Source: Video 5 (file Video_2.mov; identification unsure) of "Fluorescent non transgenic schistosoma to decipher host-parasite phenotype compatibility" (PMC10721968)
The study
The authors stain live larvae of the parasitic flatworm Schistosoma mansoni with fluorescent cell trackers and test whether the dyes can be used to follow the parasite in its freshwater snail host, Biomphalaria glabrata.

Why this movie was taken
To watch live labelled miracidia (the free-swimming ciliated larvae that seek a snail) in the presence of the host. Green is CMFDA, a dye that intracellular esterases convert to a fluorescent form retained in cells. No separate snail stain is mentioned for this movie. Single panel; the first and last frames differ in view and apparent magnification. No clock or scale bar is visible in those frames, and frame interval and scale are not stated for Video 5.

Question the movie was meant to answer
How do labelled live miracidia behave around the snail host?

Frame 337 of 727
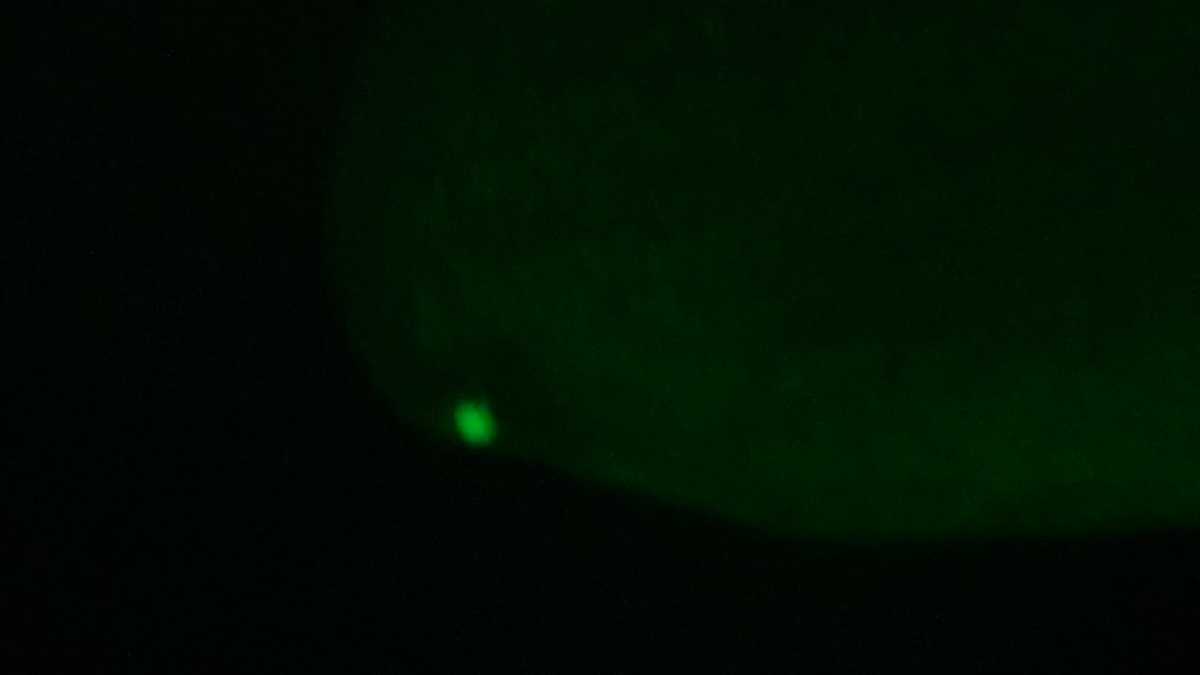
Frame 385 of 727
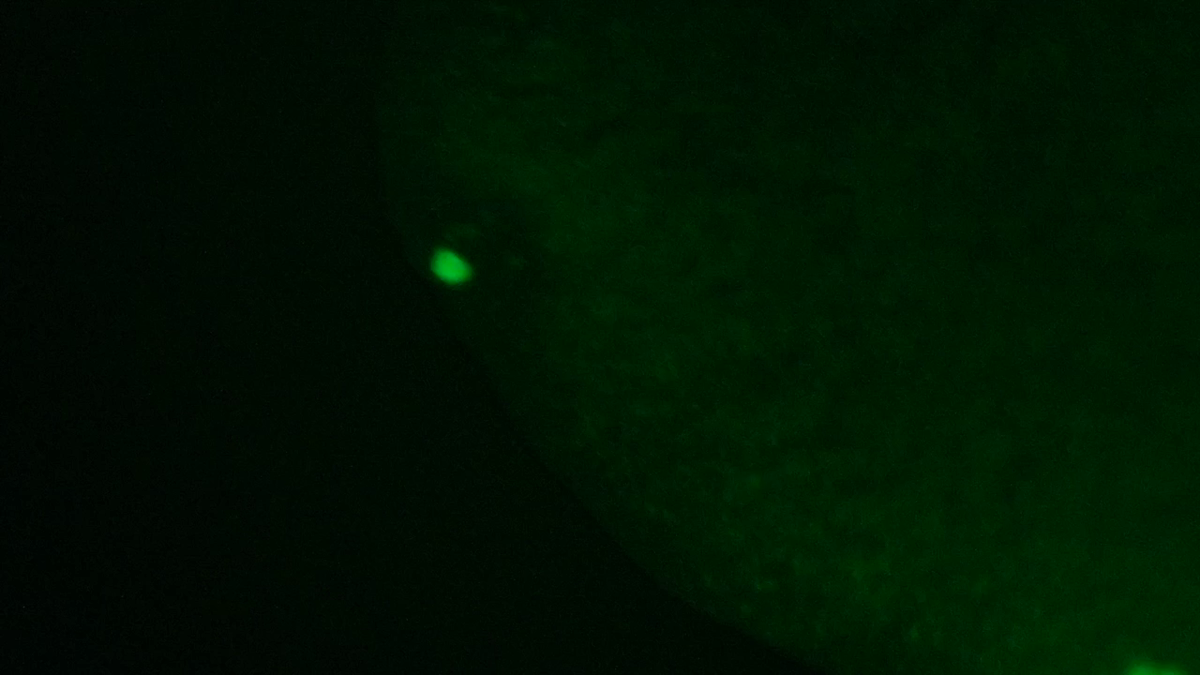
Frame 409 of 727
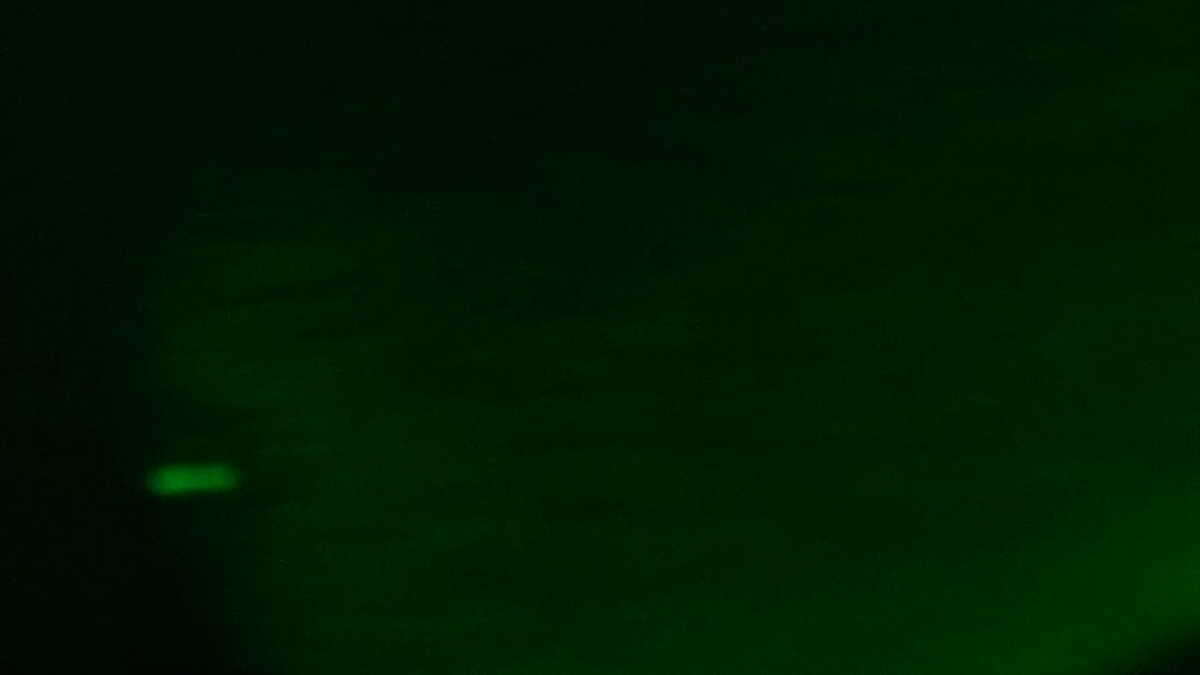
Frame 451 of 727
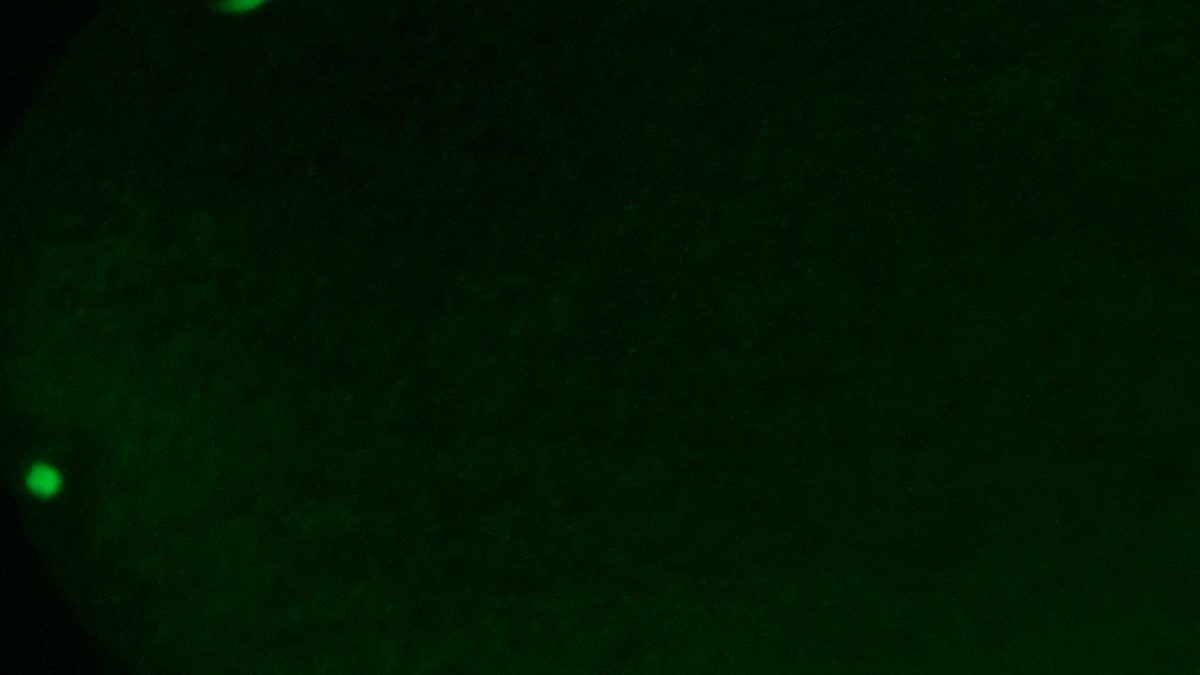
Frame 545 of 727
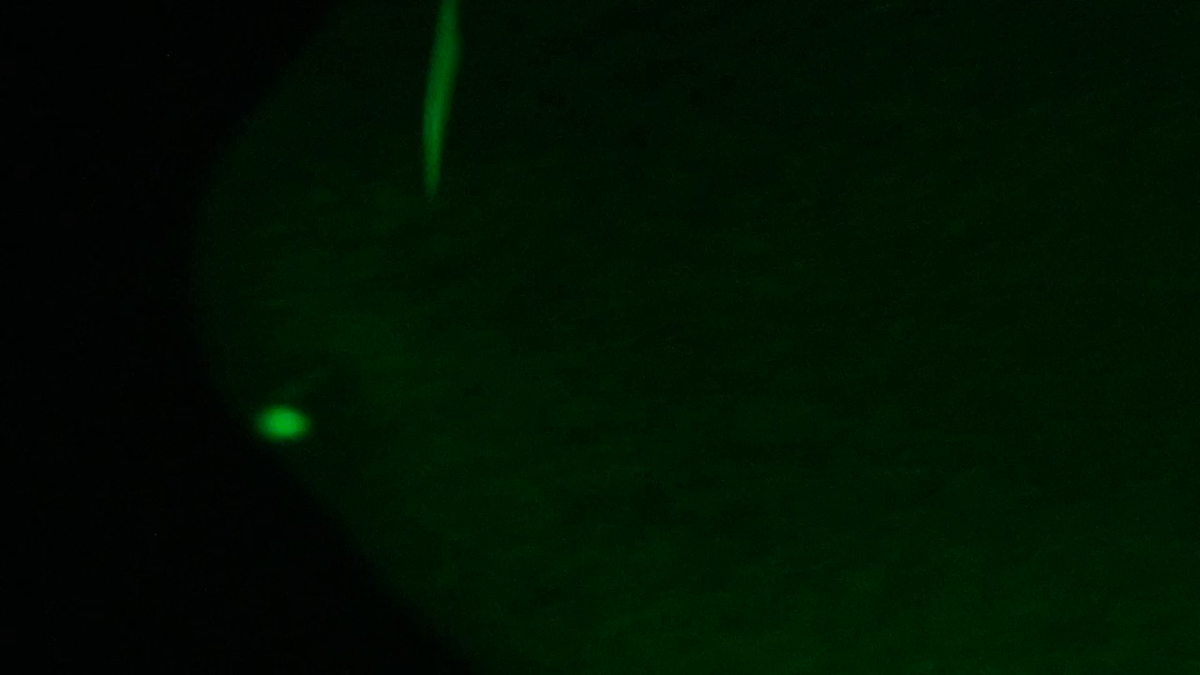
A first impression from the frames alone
One firmly held larva has an arch of dimmer host tissue; other larvae do not. Seen: the dim arch travels with the compact larva through sweeps and turns. The earlier notes put it at about 15% dimmer than tissue at the same depth. A second larva at the same margin (347-353) and free larvae over the lobe have no such arch, so a camera halo around any bright larva is unlikely. The authors' caption reportedly suggests an immediate cellular reaction. Inference: displaced, thinned or indented skin, local loss of autofluorescent secretion, or a host tissue reaction could each produce it.

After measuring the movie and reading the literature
Dim patch surrounds a larva lodged in snail skin
One parasite larva lodged in the edge of a snail's body sits beside a pocket of dimmer snail tissue that was weak or absent at the two other larvae that could be compared; the authors' own video caption most plausibly already points to it.

What could not be tested comes first. The movie has no frame of this spot before contact, no depth series, no cell markers and no inert object on the skin. Cause is therefore open, and everything below concerns one lodged larva.

A schistosome miracidium must bore through snail skin to become a sporocyst. After a cut at frame 337, one compact green larva sits in the margin of a faintly autofluorescent snail lobe, with a dim arch of tissue on its inner side. The arch shows in single brightened frames and in larva-centred averages. Much of the dimness is the rim that runs along the whole margin. With depth matched, and the larva's outline pasted elsewhere as a placebo, a 15-23% deficit remains in 337-409; 17 of 18 frames lie below every placebo in each of two versions of the test. It is 11-23% in 411-449, 5-11% in 501-579 and 17-26%, under glare, in 581-669. It is not shown in 451-499 (0/8 and 2/8 frames) and is absent in 671-727 (0/10). The first reader's 15% is fair as an average, but the arch is not constant.

The comparison larvae are few. A second larva on the lobe has no dimming (0/8 frames), but it lies deeper from the margin in projection and seems to be on the surface. A half-inserted larva before the cut, at similar depth, is below every placebo in 5 of 27 frames, with a late median of 0.96; a cruder profile gave it a larger dip. Thus 'other larvae do not' holds for one and nearly holds for the other. A camera halo is unlikely.

The best explanation is mechanical: skin displaced, indented or thinned around the lodged larva. This is inference. Chemical loss of signal (larval metalloprotease aids penetration) and a pre-existing notch remain possible. A cellular reaction is less likely, since haemocyte infiltration usually begins 2-3 h after infection and no cells are resolved, but time since contact is not stated.

The source paper's Video 5 caption mentions 'a lighter region around the parasite' and suggests an immediate cellular reaction. The opened files do not match their captions, and of those seen only this one fits Video 5. 'Lighter' most plausibly means paler. The figures opened (2, 5-8 and Supplementary Figure 1) do not show skin entry. What is added is the size, variability and loss of the dimming, and the comparison with two other larvae. Interest is low.

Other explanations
1. Loss of signal through secretion, gland discharge or local lysis (about 17%). For: larval S. mansoni metalloprotease supports penetration success. Against: nothing in the movie separates it from displacement, and lost material should not return after 671, unless the view alone changed.
2. Pre-existing notch or wide part of the dim rim (about 17%). For: rim width varies, there is no pre-contact frame, and in 451-499 the arch is not beyond the placebo range. Against: it is centred on the larva, and in 337-409 17 of 18 frames lie below every placebo (checks each).
3. Immediate host cellular reaction, the authors' suggestion (about 8%). For: the caption. Against: haemocyte infiltration usually starts 2-3 h after infection, no cells are resolved, and time since contact is not stated.
4. Camera or display halo (about 3%). Against: similarly bright larvae at the margin have 1.07-1.11 beside them, and the arch is one-sided.

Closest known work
PMC10721968 (opened): nearest. Same movie, and its caption most plausibly names the same zone. What is left as new: its size, its variation and loss after 671, and the comparison with two other larvae.
PMC6281880 (opened): haemocyte infiltration around new sporocysts usually begins 2-3 h post-infection; in the passages read, no live skin imaging or pale zone.
PMC6224180 (opened): larval metalloprotease knockdown lowers penetration success, and labelled larvae are viewed in the head-foot; in the passages read, no zone at entry.
PMC4723143 (opened): miracidium proteome including proteases; no entry imaging in the passages read.
PMC12704881 (opened): host-seeking and penetration counts; no tissue response in the passages read.
PMC6417200 (not opened; abstract): labelled cercariae entering fish.
Seven searches found no other report; older histology of miracidial penetration is largely outside this collection.

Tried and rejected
- Camera halo around any bright larva: rejected by the second and half-inserted larvae.
- Simple edge dimming: rejected for 337-409; not rejected for 451-499 or 671-727.
- Profile without local controls: masks failed in glare and it mixes lobe shading; it gave the half-inserted larva an apparent 13-18% dip at 41-71 px in 209-335, which shrank to about 4% with depth-matched local controls. This counts against a clean absence.
- Texture loss in the arch: inconsistent, not claimed.
- A check returned nothing.
- Whether the larva before the cut at 335/337 is the one after it: cannot be decided, so no 'arch appears as the larva enters' claim is made.

